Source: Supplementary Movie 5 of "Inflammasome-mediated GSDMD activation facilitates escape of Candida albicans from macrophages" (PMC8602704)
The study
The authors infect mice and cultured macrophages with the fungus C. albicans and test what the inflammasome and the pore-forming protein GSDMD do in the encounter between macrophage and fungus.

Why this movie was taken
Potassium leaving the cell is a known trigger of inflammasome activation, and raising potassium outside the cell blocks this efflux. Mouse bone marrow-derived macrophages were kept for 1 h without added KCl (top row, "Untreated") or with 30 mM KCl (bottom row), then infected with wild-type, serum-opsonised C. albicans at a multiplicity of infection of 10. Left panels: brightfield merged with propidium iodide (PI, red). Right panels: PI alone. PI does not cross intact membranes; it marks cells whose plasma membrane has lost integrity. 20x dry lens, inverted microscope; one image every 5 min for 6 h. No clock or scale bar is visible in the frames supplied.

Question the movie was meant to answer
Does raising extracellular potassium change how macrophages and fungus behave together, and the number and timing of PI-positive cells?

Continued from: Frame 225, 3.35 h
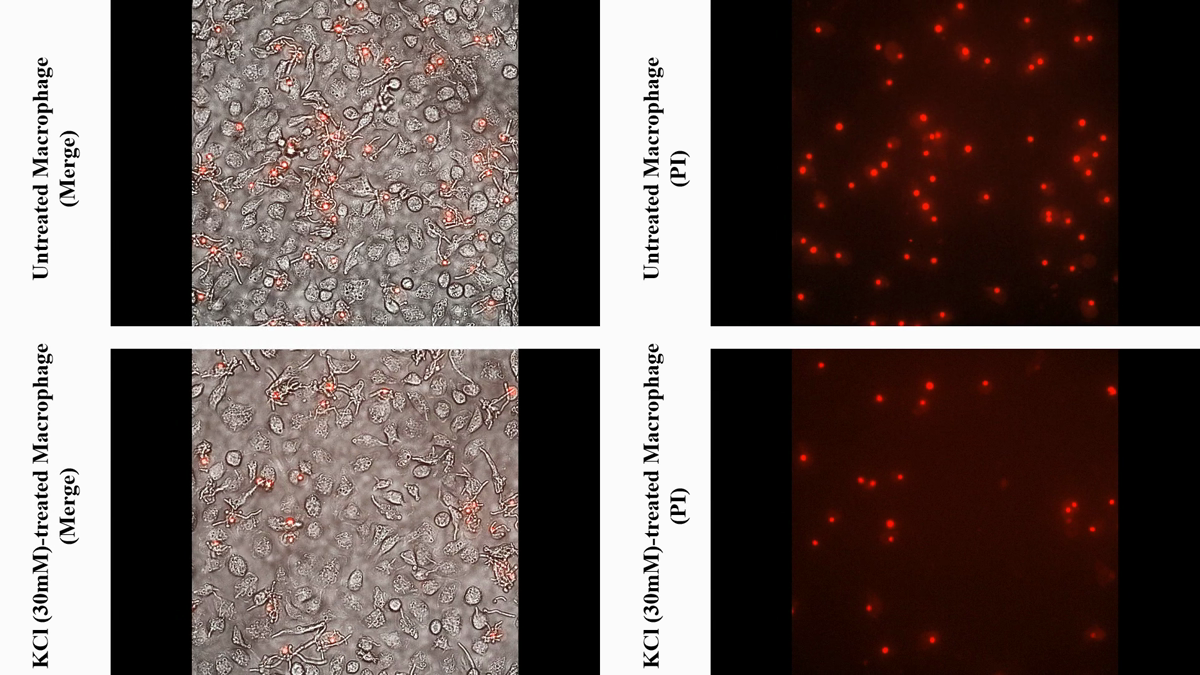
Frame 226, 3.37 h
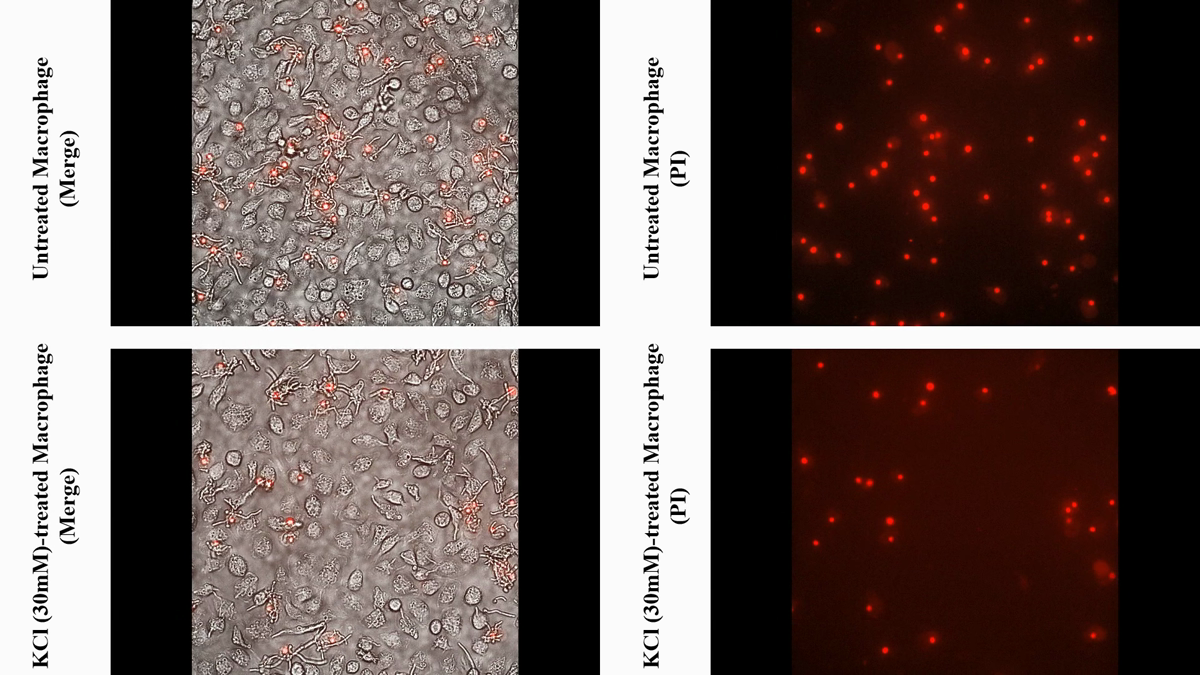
Several macrophages in high potassium are moving from initial leakage to nuclear staining. Beside fungal filaments near the right edge, a very faint haze becomes a much brighter diffuse body with a compact spot next to it. This could be cytoplasm and nucleus of one cell, or two neighbours. A dim third member of the nearby cluster sharpens into a spot, as does the hazy cell near filaments at the lower right. A cell at the top gains a faint core. KCl therefore still lets membrane failure run through to nuclear staining, whether by residual GSDMD activity, piercing or candidalysin.

The faint isolated haze in the KCl centre vanishes in a single imaging step, while one of similar size and brightness appears lower in the field. A leaky cell should not lose its PI so suddenly, so both are more likely drifting debris, perhaps the same piece.

Untreated PI and both merges are essentially unchanged, probably because the panels do not update together, so this interval cannot compare death rates or show hyphal growth.

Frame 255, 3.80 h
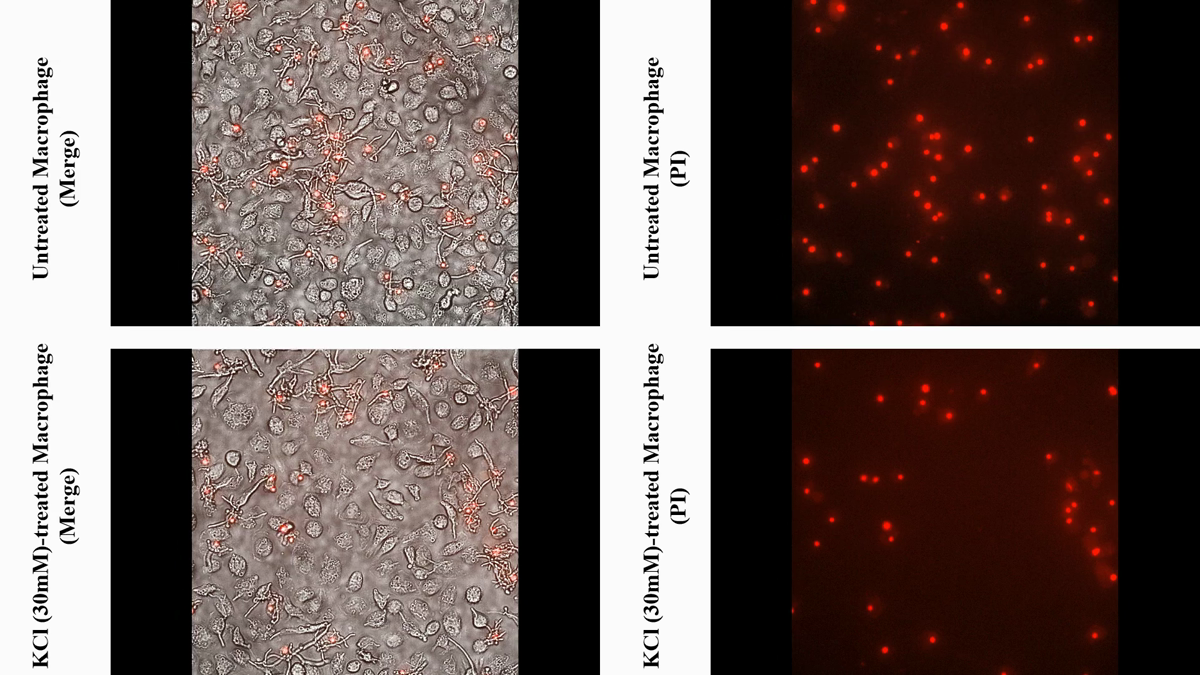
Macrophages in high potassium are now losing membrane integrity about as fast as untreated ones. The KCl field gains roughly seven PI-positive spots, reaching just over thirty, including hazes that have condensed. The untreated field gains a similar number from the high fifties. This supports KCl delaying lysis more than preventing it, although the untreated field still has the larger total and its crowded spots make the count approximate.

New KCl deaths gather beside lengthening hyphae, with several in succession near the right edge, while the sparsely filamented centre stays PI-negative. Local fungal damage, through piercing or candidalysin, probably sets who dies; inflammasome signalling through incompletely suppressed efflux would look similar.

A KCl cell below the top cluster passes from haze to a compact, probably nuclear, spot in about 15 minutes, while another near the right edge takes about 5 to 10. Staining speed therefore varies within KCl. The diffuse body of 3.37 h spreads and dims without forming a core of its own, so it is probably cytoplasm of the cell whose nucleus lies beside it. The new nucleus just above it belongs to a separate macrophage buried in the same fungal clump.

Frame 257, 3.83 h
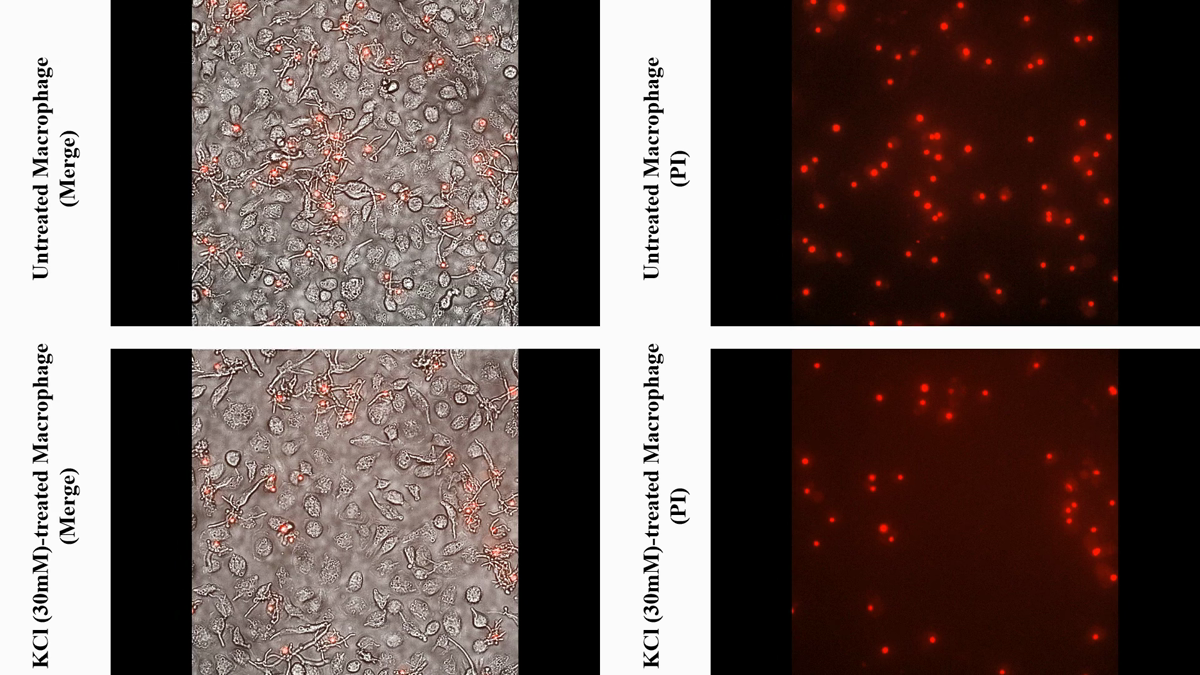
One or more macrophages in high potassium have begun to lose membrane integrity within the filament-rich cluster near the top. PI appears there as a weak, patchy haze with a small dim core between already stained nuclei, so dye entry is probably recent and nuclear staining incomplete. Fainter hazes beside a stained nucleus near the left edge and in the upper right may be further leaky cells, but are too weak to count. The top haze fits the local pattern of death beside hyphae and cannot separate GSDMD pores from piercing or candidalysin.

The two close PI-positive nuclei left of centre swing from side by side to one above the other, while a third nearby barely moves. This argues against stage drift; a growing hypha or living macrophage probably turned the remnants.

Untreated PI and both merges show no clear change, probably because panels again update separately, so this interval says nothing about relative death rates.

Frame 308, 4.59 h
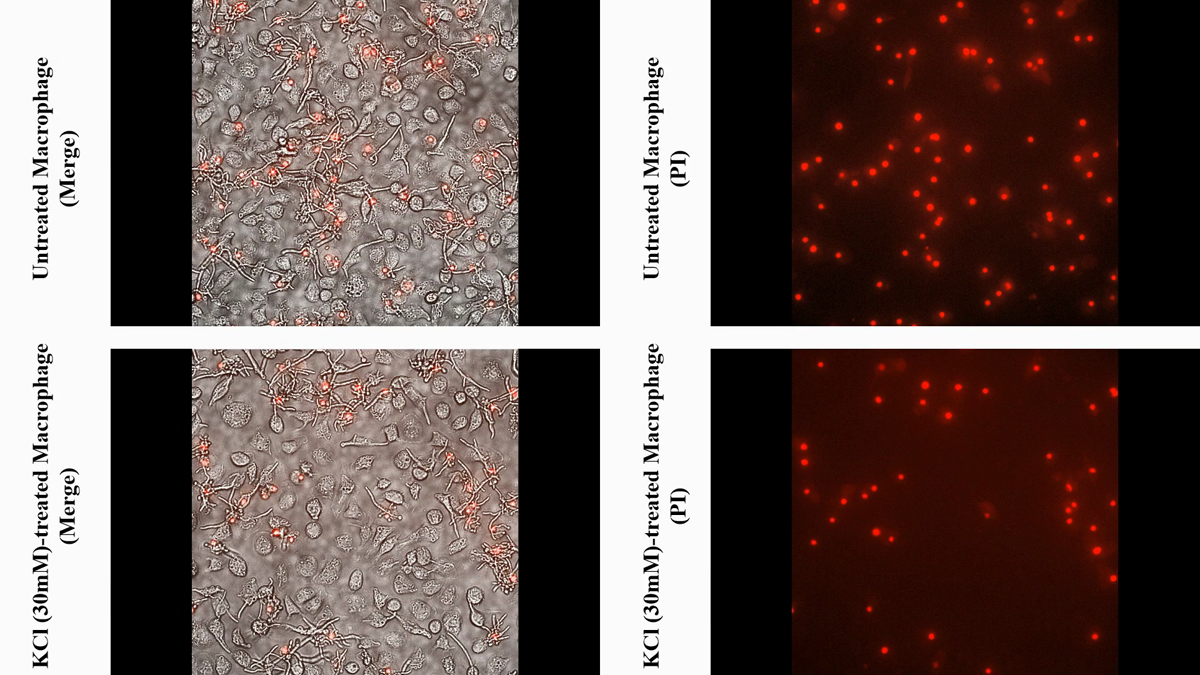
Macrophages in both conditions keep lysing, but high potassium no longer matches the untreated rate. Over about 45 minutes, roughly four KCl cells complete compact, probably nuclear, staining, taking that field to the mid-thirties. The more crowded untreated field gains perhaps six to eight, several beside earlier deaths. This tempers my 3.80 h statement that losses were about equal: KCl may still lower the rate, although local fungal load and the number of susceptible cells left could also explain it.

The KCl haze in the top cluster and the one at upper right sharpen within about 10 minutes, confirming real leakage. Two macrophages at the left leak and condense similarly later. By the end, a new haze appears near the top and another, with a small core, in the previously PI-negative centre, where filaments are few; the latter could be a leaky cell or drifting debris.

Hyphae form denser networks in both fields, yet many KCl macrophages remain PI-negative. The neighbouring nuclei left of centre turn again and shift together, consistent with pushing by hyphae or living cells.

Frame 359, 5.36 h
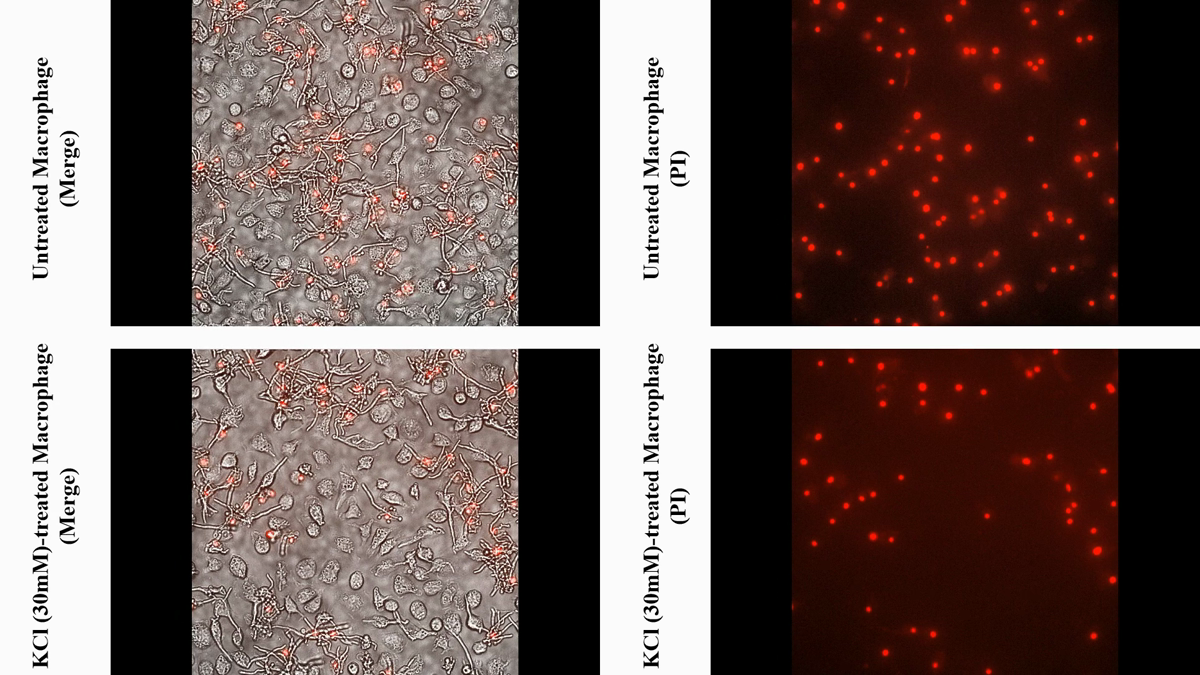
Macrophages keep lysing in both conditions, with high potassium still running at a little over half the untreated pace. The KCl field gains roughly seven PI-positive cells, reaching the mid-forties, while the crowded untreated field gains about a dozen, reaching the high eighties. This supports my 4.59 h suggestion of a lower KCl rate, although local fungal load and the smaller number of cells in that field could also explain it. The near-equal rates around 3.4 to 3.8 h now look like a delayed KCl wave rather than a lasting match.

New KCl deaths again cluster beside lengthening hyphae. Cells at upper right, left and right pass from haze to spot in about 5 to 15 minutes, much like an untreated group that leaks together. Once leakage starts, potassium apparently changes little. A fresh haze appears in the top cluster by the end.

The central KCl haze condensed within about 10 minutes and persists against a hypha, so it was a dying cell rather than drifting debris. Its neighbours remain PI-negative, either protected or simply little exposed to fungus. A stained nucleus at the left edge shifts steadily inward, probably pushed by hyphae.

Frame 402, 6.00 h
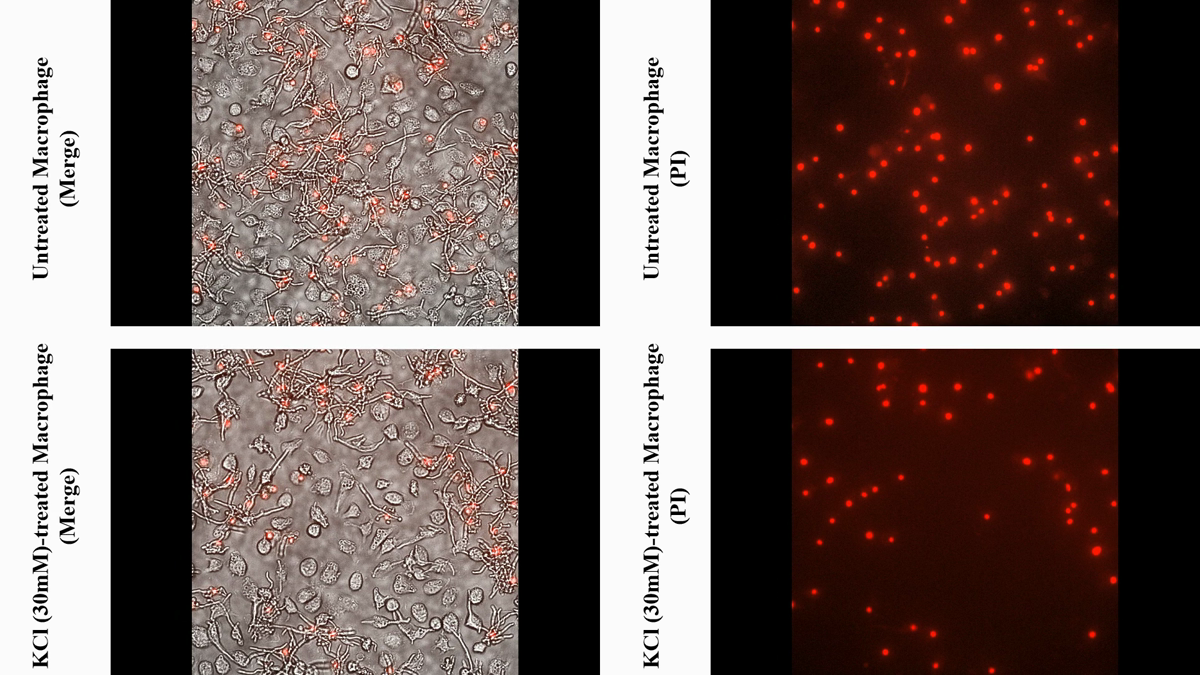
Macrophages are still lysing in both conditions when the recording stops. New PI images end at about 5.7 h and the last one is then held, so the constant count in the final quarter hour is no sign that death has ceased. Over the roughly 25 minutes that were recorded, the untreated field gains about five PI-positive cells, reaching about ninety, and KCl about four, reaching fifty; neither pace has clearly fallen. One untreated cell beside the central deaths goes from haze to core in about 15 minutes, while a broader haze left of it brightens slowly. In KCl, the top-cluster haze I noted at 5.36 h condenses into a close pair of small spots, and a new spot appears at the lower left.

PI-negative macrophages remain in both fields, most obviously in the sparsely filamented centre of KCl. Some in KCl are drawn out along hyphae or joined to them, yet exclude PI, so contact with a filament is not immediately lethal. Hyphae remain dense around the deaths in both fields, including along the bottom of KCl, so high potassium has not stopped fungal growth.

Overall, KCl gave fewer and later membrane failures, consistent with potassium efflux promoting lysis but not with its being indispensable. Unequal crowding, fungal load and osmolarity still limit that inference, and PI alone cannot identify GSDMD.

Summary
Serum-opsonised yeast meet macrophages, which probably bind and engulf them. Some yeast already carry short germ tubes or buds in the first image, and by 0.76 h germ tubes are distinct on and inside macrophages in both conditions, with almost no PI entry. From about 1 to 1.4 h these lengthen into hyphae and macrophages begin to lyse. The first image is held for almost half an hour, so by true imaging time this is about 40 to 70 minutes in. In other work, hyphal damage and potassium loss activate NLRP3, and GSDMD pores then open the membrane; PI shows only that it opened.

Dying macrophages typically pass from a faint PI haze to a compact, probably nuclear, spot in about 5 to 15 minutes, with the same median (about 10) in both conditions. Untreated PI-positive cells rise from about fifteen at 1.4 h to just over thirty at 2.2 h, the mid-fifties at 3.2 h and about ninety at the end. KCl cells go from about six to ten, just over twenty and fifty, with lysis accelerating after 2.4 h. Hyphae become dense networks around the deaths in both fields. New images stop near 5.7 h while cells are still dying in both; many KCl macrophages in the sparsely filamented centre remain PI-negative.

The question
The movie answers it partly. High potassium goes with fewer and later membrane failures: the 2.27 h frame shows more than a threefold gap, and KCl reaches thirty PI-positive cells about 1.7 h after the untreated field. At the end the gap has shrunk to just under twofold. Potassium therefore seems to change how often and when cells fail, not how staining proceeds afterwards, and efflux probably promotes early lysis without being indispensable. Yeast clustering and filamentation proceed in both conditions, although the untreated field appears to end with more extensive hyphae. The companion movies support this reading: wild-type macrophages without KCl reach about 84 PI-positive cells in another 6 h field, Casp1/11-deficient ones only about 37 after a similarly delayed start, and Gsdmd-deficient ones also show fewer and later deaths. With one field each, unequal crowding (0.00 h), uncertain fungal load and no osmotic control, I still cannot assign the whole difference to efflux, nor the deaths to GSDMD.

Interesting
First, KCl deaths cluster beside hyphae, leaving a largely PI-negative centre (3.80 and 6.00 h); the one central death lies against a hypha. Local fungal contact may set who dies, rather than secreted signals spreading through the culture. I am fairly sure of the pattern, less of the cause, since some KCl macrophages are stretched along hyphae without admitting PI. Labelled fungus would allow death to be scored against each cell's fungal load.

Second, KCl deaths accelerate after 2.4 h as hyphae lengthen. A later route less dependent on efflux may take over: deaths also continue without caspase-1/11 or GSDMD in the companion movies, and candidalysin can lyse phagocytes without the inflammasome as well as trigger NLRP3 through potassium efflux (PMC6189146). Incomplete inhibition is equally possible. Moderately sure of the timing; adding KCl to Gsdmd- or caspase-deficient macrophages, with a sodium chloride osmotic control, would show whether it removes any further deaths.

Third, stained nuclei left of centre in KCl turn and shift while a neighbour barely moves (3.83 and 4.59 h). Hyphae or living macrophages probably push or clear the remnants. Confidence is low; faster imaging with labelled hyphae and macrophage membranes would separate these.

